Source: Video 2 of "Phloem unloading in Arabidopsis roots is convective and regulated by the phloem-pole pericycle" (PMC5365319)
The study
The authors combine live imaging of intact roots, electron microscopy and modelling to ask how solutes and proteins leave the phloem near the root tip. The phloem there ends in files of protophloem sieve elements (PSEs), each file bordered by companion cells, an immature metaphloem sieve element and two phloem-pole pericycle (PPP) cell files.

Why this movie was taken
It follows a large phloem protein in the unloading zone of a living, growing root. The transgenic line makes SEOR-YFP (112 kDa, yellow), a sieve element protein fused to YFP, from a promoter active only in young sieve elements. Yellow shows where the fusion protein is. Single confocal panel, labelled "SEOR-YFP protein in root unloading zone". The printed clock runs from 0 to about 1 h 32 min; a small scale label in µm is at lower right. Individual cells and the direction of the root tip are not labelled in the frames.

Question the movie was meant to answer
In which cells is SEOR-YFP found in the unloading zone, and does its distribution change over time as the root grows?

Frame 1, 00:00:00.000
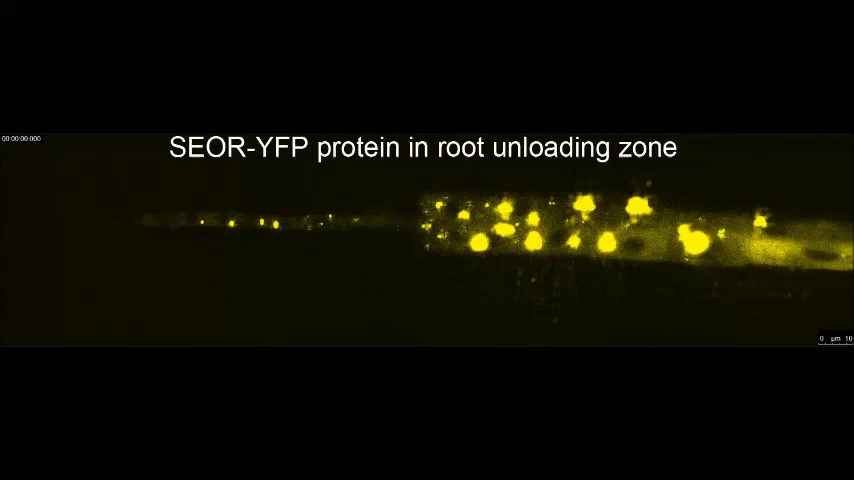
The phloem delivers sugar and protein to the root tip through files of protophloem sieve elements (PSEs), living tubes that lose their nuclei as they mature. Arriving sap must leave through plasmodesmata into neighbouring cells, to feed growth. Small solutes pass such channels readily in many tissues, whereas a 112 kDa protein is usually expected to be held back. SEOR-YFP therefore tests that limit: it is made in young sieve elements, so fusion protein in a non-sieve cell would most simply mean it had crossed a wall, unless the promoter is active there too.

At time zero, the protein already occupies two different compartments. A slender, faint file, probably a PSE strand, holds a few small bright bodies, likely SEOR assemblies or labelled sieve element contents. Beyond an abrupt boundary, wider tissue contains much larger aggregates plus diffuse protein, strongest at the far end. Oval unlabelled areas in the diffuse signal could be nuclei or vacuoles excluding the large fusion protein; nuclei would argue against mature sieve elements. The width and position suggest PPP cells, but young sieve elements cannot be excluded. The sharp edge and dark surroundings suggest the protein is confined. One frame cannot show whether protein is moving.

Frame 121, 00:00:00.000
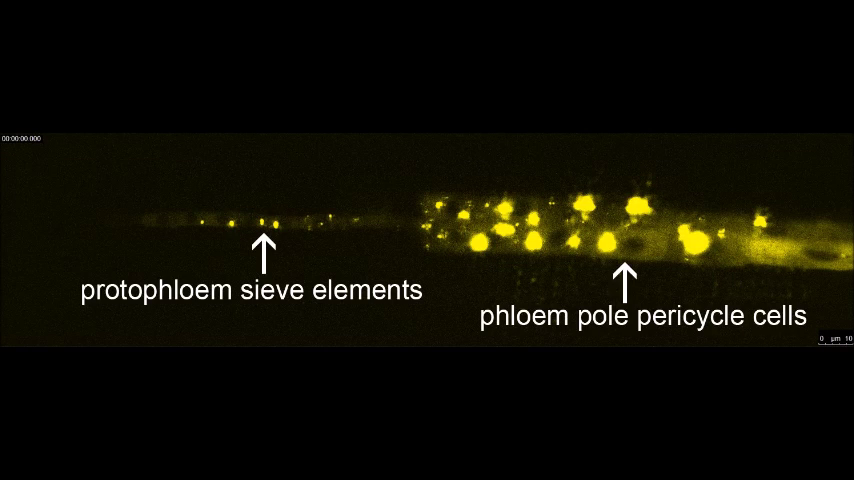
The root has had no time to change, because the clock is still at zero and this is the same moment held while the authors name the cells. They identify the slender file as protophloem sieve elements and the wide, strongly labelled tissue as phloem-pole pericycle (PPP), which supports the earlier PPP reading over young sieve elements.

That makes the distribution more telling: PPP cells hold far more visible SEOR-YFP than the sieve element file in this plane, although the promoter is meant to be active only in young sieve elements. The simplest explanation is that the protein crossed into PPP through plasmodesmata, though leaky promoter activity remains possible. The large aggregates look far too big for such channels, so SEOR-YFP probably crossed as single molecules or small complexes and assembled after arrival. PPP cells keep their nuclei, so the dark ovals could be nuclei, though vacuoles remain possible. Whether transfer is continuing cannot be judged yet.

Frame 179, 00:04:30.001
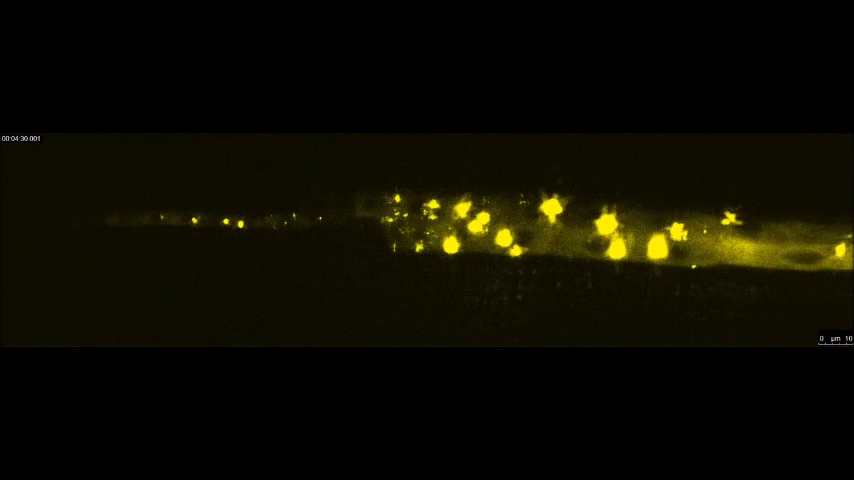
The PPP is taking up SEOR-YFP in one more cell while the PSE beside it loses protein, the first hint of transfer in progress. From about 2:30, one file's next tipward cell fills dimly and evenly, to a sharp end about 8 µm beyond the older edge. Meanwhile, the PSE stretch closest to the labelled PPP loses roughly two thirds of its diffuse signal, whereas stretches farther tipward hold theirs. That pairing fits soluble protein leaving the PSE through plasmodesmata, although a local dip out of focus, or late promoter activity in PPP, could mimic it. The adjoining file's next cell stays dark, and tissue outside PPP shows no gain.

The root is also elongating. The whole strand slides toward the PSE side, and the PSE bodies travel further than the PPP region farthest from them, stretching the tissue between by a few percent, which suggests the tip lies beyond the PSE file.

Within older PPP, one large body passes the dark oval beside it, shifting roughly 15 µm shootward relative to it, while a smaller one moves the opposite way. Cytoplasmic streaming, probably driven by myosin on actin, would explain this, so the aggregates seem to be mobile bodies rather than wall deposits.

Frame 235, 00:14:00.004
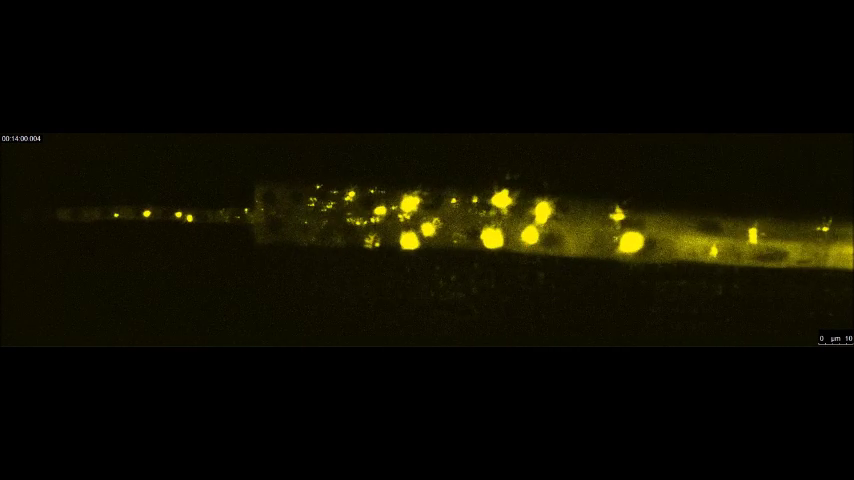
The PPP labelling advances again, in a larger batch than the single cell filled earlier. The second file, dark until about 7:30, shows a faint new end by 8:30 and brightens steadily until about 14 minutes; the adjoining file fills to the same edge between about 11:30 and 14. The edge of the second file ends some 24 µm closer to the probable tip than tissue movement explains, so delivery is abrupt in space but takes about six minutes to build up.

The protein fills these cells diffusely up to a sharp end, probably a cross wall, with no large aggregates there. About three dark ovals, 6 to 9 µm apart, become outlined in the newly filled stretch; if they are nuclei, several short cells filled almost together. Such timing suggests a pulse of soluble protein released from the PSE, whose file meets the labelled cells, although entry from older PPP cells, late promoter activity or a focus shift remain possible. The cell filled earlier already shows puncta from about 6:30, so assembly probably follows arrival within minutes.

Growth continues to stretch the tissue slightly, and streaming carries one large aggregate past a dark oval. The surrounding tissue remains unlabelled, so any unloading is confined to PPP.

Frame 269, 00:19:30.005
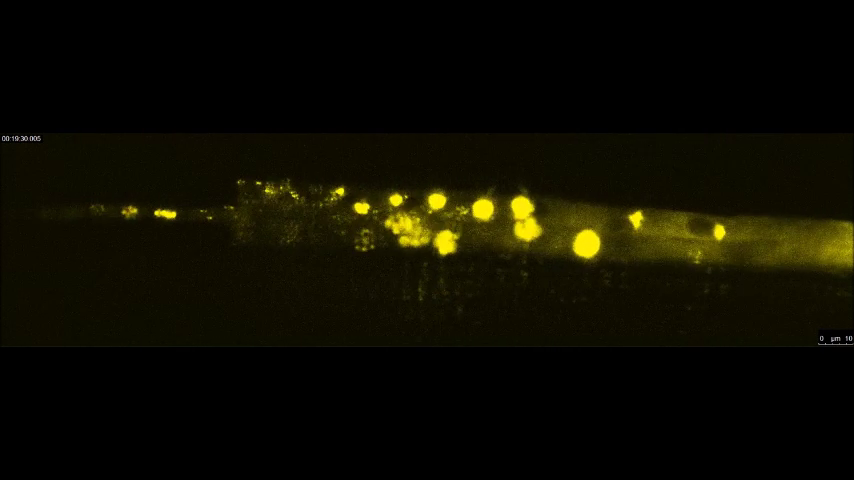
The protein in the newly labelled PPP cells is changing form, from mostly diffuse to finely speckled, without spreading further. Their sharp end travels with the PSE bodies, so SEOR-YFP has not entered another tipward cell. Small puncta multiply there from about 15 to 17 minutes, which supports the earlier idea that soluble protein arrives first and then assembles.

In older PPP cells, the aggregates behave as loose, remodelling clusters. Two neighbours come together by 15:30, while a nearby body seems to shed a lobe that moves toward them by 17 minutes. The combined mass then looks granular and dimmer. Loosening into subunits is possible, but PSE bodies turn grainy too by the end, so focus or optical distortion probably contributes.

Two large bodies stream roughly 10 µm tipward relative to the tissue while another lags, so movement is not simply growth. Tissue between the basal dark oval and the PSE bodies stretches about 3%. Faint speckles outside the PPP may be scattered light, so they do not establish escape.

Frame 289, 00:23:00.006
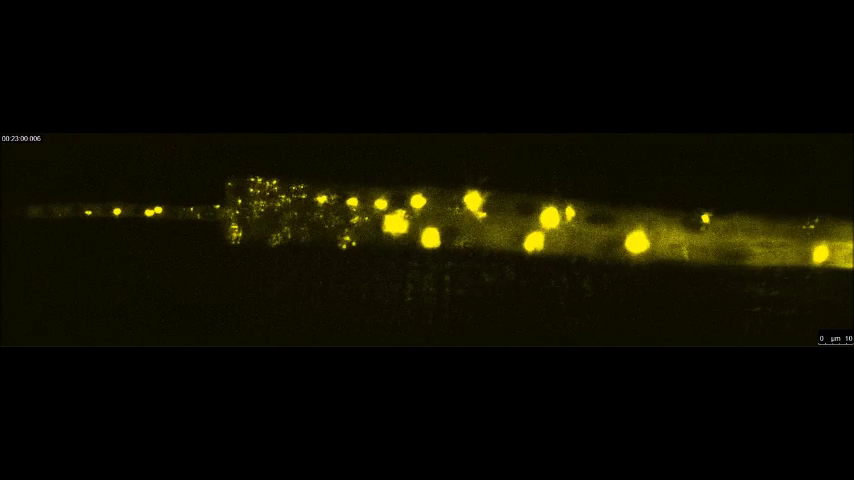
The PPP cells are streaming SEOR-YFP aggregates in both directions, which strengthens the case for active transport. Large bodies leave an earlier cluster in turn: one moves about 8 µm shootward within 30 seconds and then stalls, while two more start after 21:30. The largest covers roughly 15 µm shootward as a smaller body passes it tipward. A shared lane cannot carry both, so they probably follow separate actin tracks or occupy neighbouring PPP cells. Another large body appears at the shootward end by 23:00, probably carried in from beyond the view.

The granular mass noted earlier is compact again by 21:00, as PSE bodies also sharpen, so its apparent loosening was probably mostly optical.

In the youngest labelled PPP cells, puncta now stand out more crisply, some lined along the probable end wall. This fits continuing assembly, although sharper focus may contribute. The labelled edge moves with the PSE bodies, so no further tipward cell has filled, and the tissue outside PPP shows no convincing gain.

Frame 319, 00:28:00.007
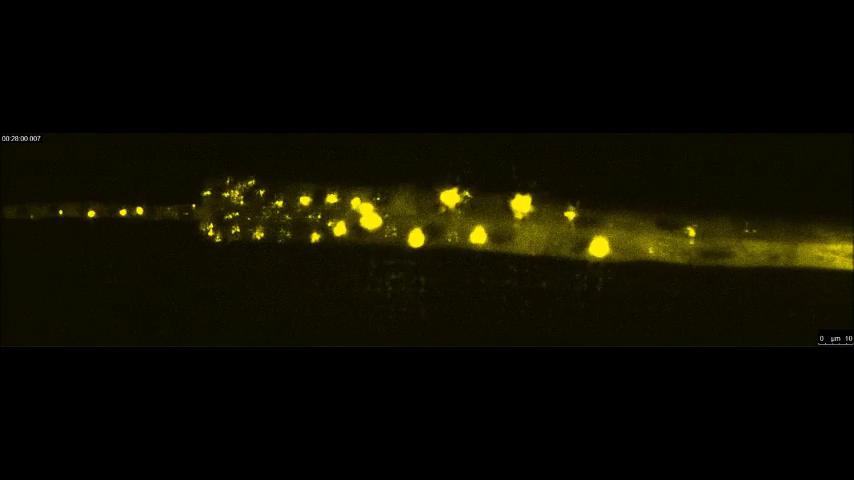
The youngest PPP cells are gathering SEOR-YFP into fewer, coarser bodies, the clearest evidence yet that assembly continues after arrival. A loose speckled patch there draws together into a compact aggregate by about 27 minutes, and the puncta behind the end wall thicken into clumps. The PSE bodies stay similarly crisp, so focus alone is unlikely to explain this. Coalescence of existing puncta is enough; no fresh delivery from the PSE is needed.

Older PPP cells keep streaming. From about 26 minutes, one large body slips past a dark oval, ending roughly 9 µm tipward relative to the tissue and changing outline on the way, as if soft or loosely packed. Another cluster releases a body tipward while others crowd against it.

Two neighbouring PSE bodies separate by about 2 µm, so their contents are not completely fixed. The labelled edge still travels with the PSE bodies, with no new cell filled and no clear outward spread.

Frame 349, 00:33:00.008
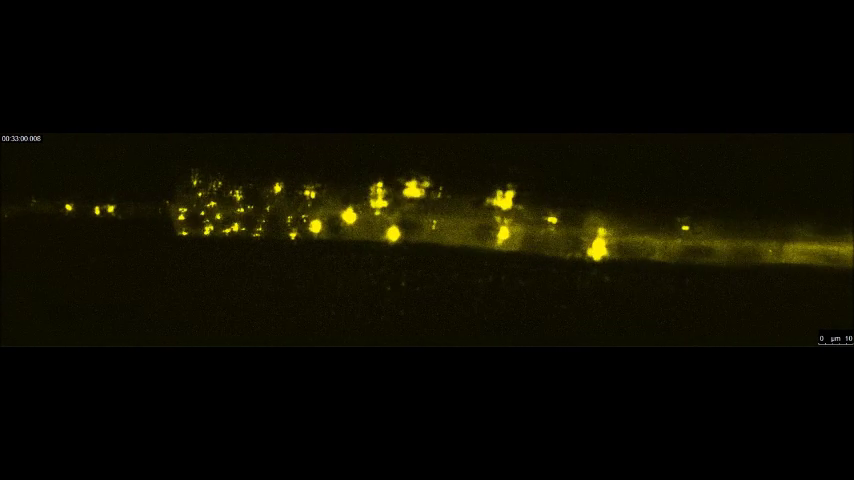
The older PPP cells are still carrying SEOR-YFP bodies both ways, and one large body reverses. It runs about 14 µm tipward past its neighbours until 31 minutes, then appears to return a similar distance within the next minute. Nearby, a second body slips around a dark oval, covering roughly 15 µm shootward between 29 and 31 minutes before stalling. Bursts, stalls and reversal fit motors engaging differently oriented actin tracks better than steady bulk flow.

The reversing body ends up lobed, and another cluster breaks into loose pieces beside its neighbour around 32 minutes. Several bodies closer to the PSE stay compact, so these are probably soft, divisible assemblies, though PSE bodies also look slightly ragged and focus may contribute.

In the youngest PPP cells, puncta stay numerous and do not clearly coarsen further. Their labelled edge still moves with the PSE bodies, with no new cell filled and no convincing outward escape. PPP confinement therefore persists despite vigorous internal mixing.

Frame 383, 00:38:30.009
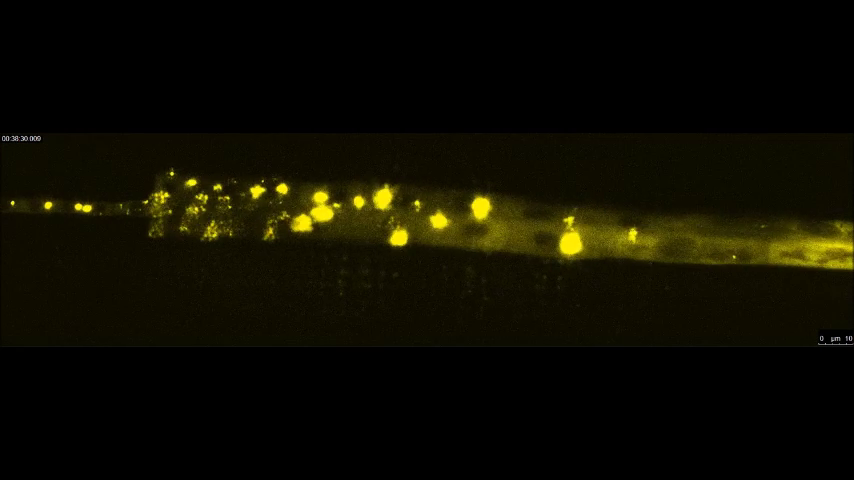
The older PPP cells keep transporting SEOR-YFP bodies, again in bursts rather than at a steady flow. A large body sits shootward of a dark oval until about 35:30, passes it by 37:00, and stalls by 37:30, a run of roughly 15 µm tipward relative to the oval. The oval is left undisturbed, consistent with cargo moving through cytoplasm around a nucleus. Another large body barely shifts while its tissue slides tipward, so it is moving shootward relative to its cell.

Several lobed masses become rounder and more compact, suggesting their loose pieces coalesce. In the youngest PPP cells, some puncta join into compact bodies while others nearer the end wall gather into grainy patches; PSE bodies remain crisp, so focus alone is unlikely, although depth could differ.

The adjoining PPP file shows more diffuse signal and its own dark oval, perhaps because it entered the focal plane. The labelled edge still travels with the PSE bodies, with no further cell filled or clear escape outside PPP.

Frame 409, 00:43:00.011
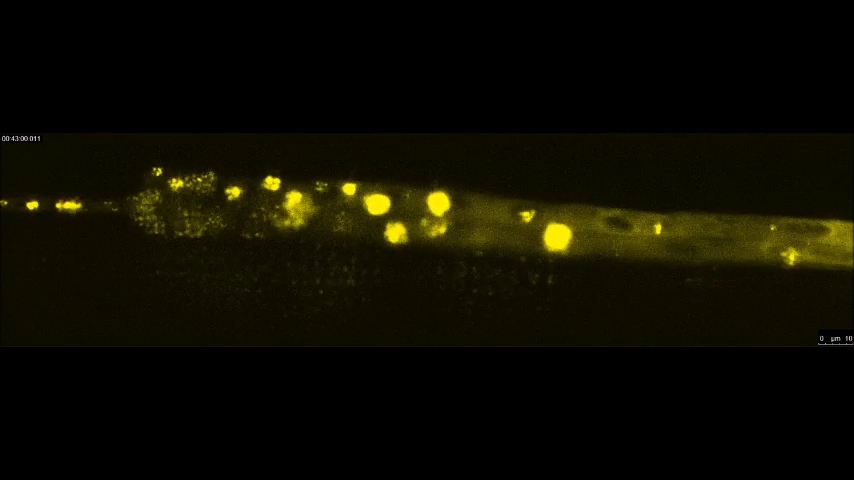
The older PPP cells keep shuttling SEOR-YFP bodies in both directions, and a close encounter shows that contact need not mean merging. One large body runs tipward past a dark oval by 40:00 and meets a smaller one moving shootward relative to its tissue. The two look joined, but by 41:00 they are distinct again and remain side by side. They may lie in separate PPP files, or be assemblies that touch without fusing. A small body beside the largest aggregate barely leaves its neighbour until 42:00, then travels about 9 µm tipward within a minute, another burst that fits motor-driven transport on actin.

The youngest PPP cells appear to lose their compact bodies to fine, dim speckle, but this is probably not disassembly: PSE bodies turn grainy too, and different dark ovals become clear in the shootward PPP, suggesting altered focus.

The labelled edge still moves with the PSE bodies, so no further cell has filled, and the faint speckles outside PPP remain unconvincing as escape.

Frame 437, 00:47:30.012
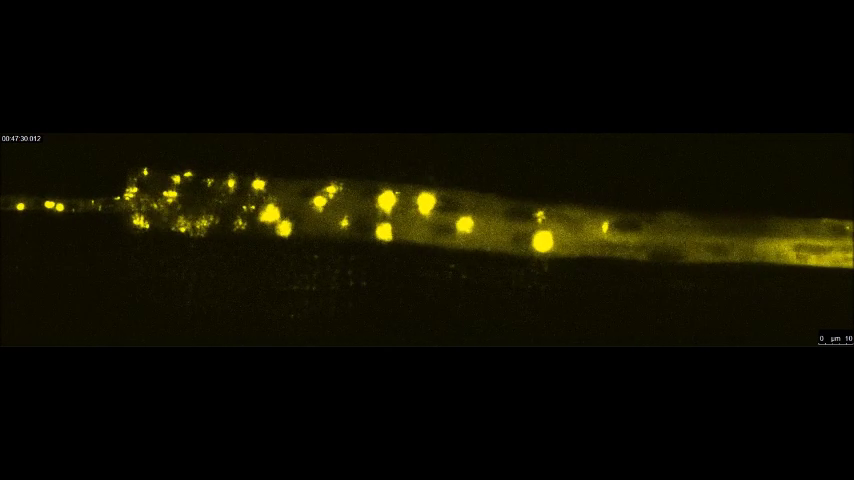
The older PPP cells keep moving SEOR-YFP bodies in short sprints. A small body passes a dark oval between 43:30 and 44:00, covering about 16 µm tipward, then stalls. A second appears to run about 9 µm tipward, reverse, and travel nearly 20 µm shootward by 45:00, stopping beside the largest aggregate. Rapid reversal again favours motors on actin over one-way flow.

A body beside the granular mass leaves it by 43:30, then meets its shootward neighbour around 47:00 and slips past without merging. The mass itself becomes compact and resolves into two bodies, so part of its apparent looseness was optical while the separation is probably real.

In the youngest PPP cells, compact bodies reappear by 46:00 as PSE bodies sharpen, supporting the view that their earlier loss was not disassembly. The shootward PPP shows stronger diffuse protein, but this accompanies the focus change and does not prove new delivery. The labelled edge follows the PSE bodies; no further cell fills, and PPP confinement holds.

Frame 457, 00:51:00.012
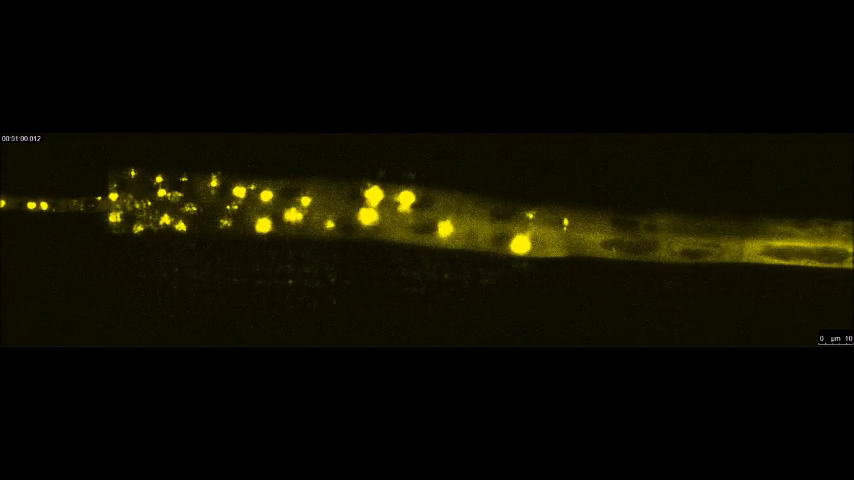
The older PPP cells continue sorting SEOR-YFP bodies individually, and two pairs separate. The two bodies that emerged from the granular mass part by 49:00, as one travels roughly 7 µm shootward relative to the tissue and then stalls, confirming that they were distinct. Another pair stays together until 50:00, then one member covers a similar distance tipward within a minute. Such selective bursts fit motor-driven cargo. Elsewhere, two large bodies drift into contact across the strand, but fusion is not shown.

The oldest visible PPP region, farthest from the PSE, has much stronger diffuse protein around an unlabelled oval now about 25 µm long, a stretched nucleus or perhaps a vacuole entering focus. Its bright, fairly abrupt tipward limit moves with the tissue, so it may be a cell boundary that slows exchange between successive PPP cells, although depth could contribute.

The youngest labelled edge still follows the PSE bodies; no further cell fills, and PPP confinement holds.

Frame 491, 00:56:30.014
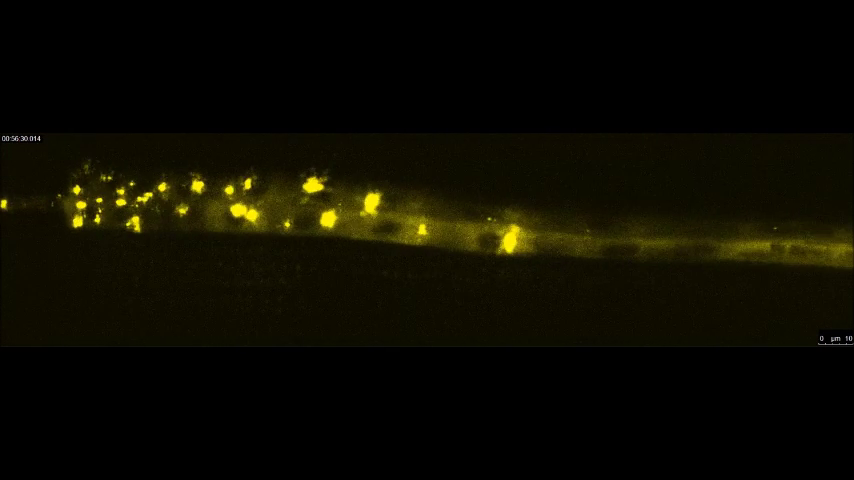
The older PPP cells are making their clearest reversals yet, with three neighbouring SEOR-YFP bodies turning round. One shifts roughly 8 µm shootward past a dark oval, mostly between 53:00 and 53:30, and is back tipward of it by 56:30. A smaller one passes the same region tipward by 55:00, then appears to return about 20 µm by 56:30. The largest moves tipward until 53:30, then nearly 15 µm shootward by 55:30, stopping short of a probable cross wall. Such unsynchronised turns favour motors on opposed actin tracks and argue against pressure-driven flow.

Two other bodies come together by 55:00 but remain a lobed pair. In the youngest PPP cells, loose patches look more compact, though the PSE bodies are leaving view and no longer check focus well.

The strong diffuse signal in the oldest PPP fades as its oval blurs, so its earlier brightness was probably partly focal depth rather than retained protein. The leading edge still moves with the tissue, without convincing outward spread.

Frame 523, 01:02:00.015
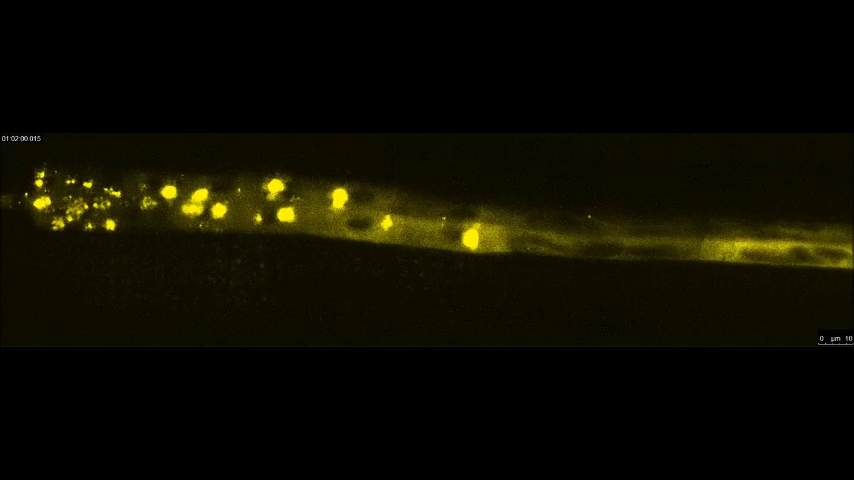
The PPP cytoplasm carries a small SEOR-YFP body out and back around the same dark oval, which shows two opposed routes close together. The body runs roughly 18 µm tipward relative to the oval by 01:00, skirting one side. By 01:01 it touches a larger body, and by 01:02 it is shootward again, apparently by the opposite side. This fits motors on oppositely oriented actin tracks around a nucleus. Contact again does not lead to capture.

Other assemblies do gather. Two smaller bodies move in beside an older pair, and one large body's loose pieces draw in, so coalescence looks selective.

In the youngest PPP cells, compact puncta become grainy from about 01:00, just as ovals sharpen in the oldest PPP and its strong diffuse signal returns. That pairing points to a focal change more than disassembly or new delivery.

Growth stretches the tissue between the oval and labelled edge about 3%. The edge moves with its tissue; no new cell fills, and PPP confinement holds.

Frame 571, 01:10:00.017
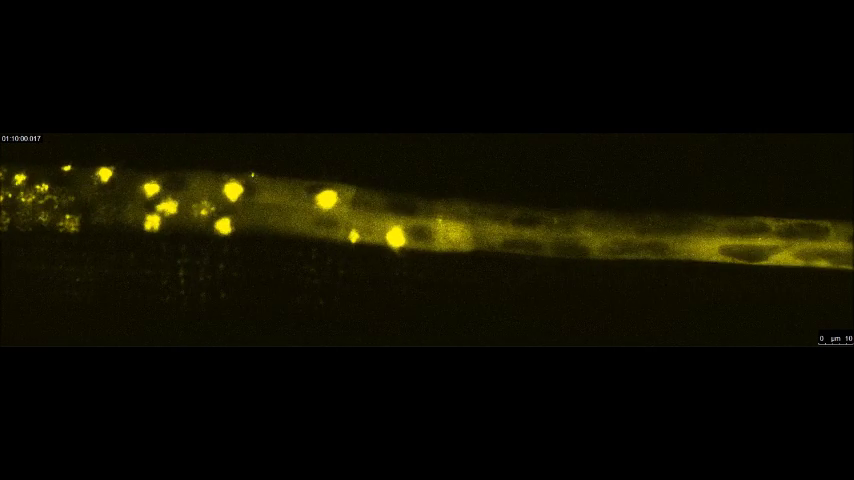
The older PPP cells keep trafficking SEOR-YFP in bursts, and probable cross walls seem to limit the runs. The largest body near one such boundary barely leaves it until 01:06, then moves about 12 µm tipward relative to it by 01:08:30 and stalls, exposing a dark oval behind. Farther shootward, a small body appears to run about 25 µm tipward by 01:06, then halts at the bright limit noted earlier. This supports a wall there: bodies this size should not fit through plasmodesmata.

Assemblies also meet without lasting fusion. Two form a dumbbell by 01:06 and one mass by 01:07, but are separate by 01:08:30, one trailing loose grains. They are either overlapping at different depths or weakly cohesive.

Several dark ovals now lie close together in the oldest PPP, and their outlines change, so some are probably vacuoles rather than nuclei. The leading edge has left view, so further tipward filling can no longer be tested, but the remaining PPP shows no convincing outward spread.

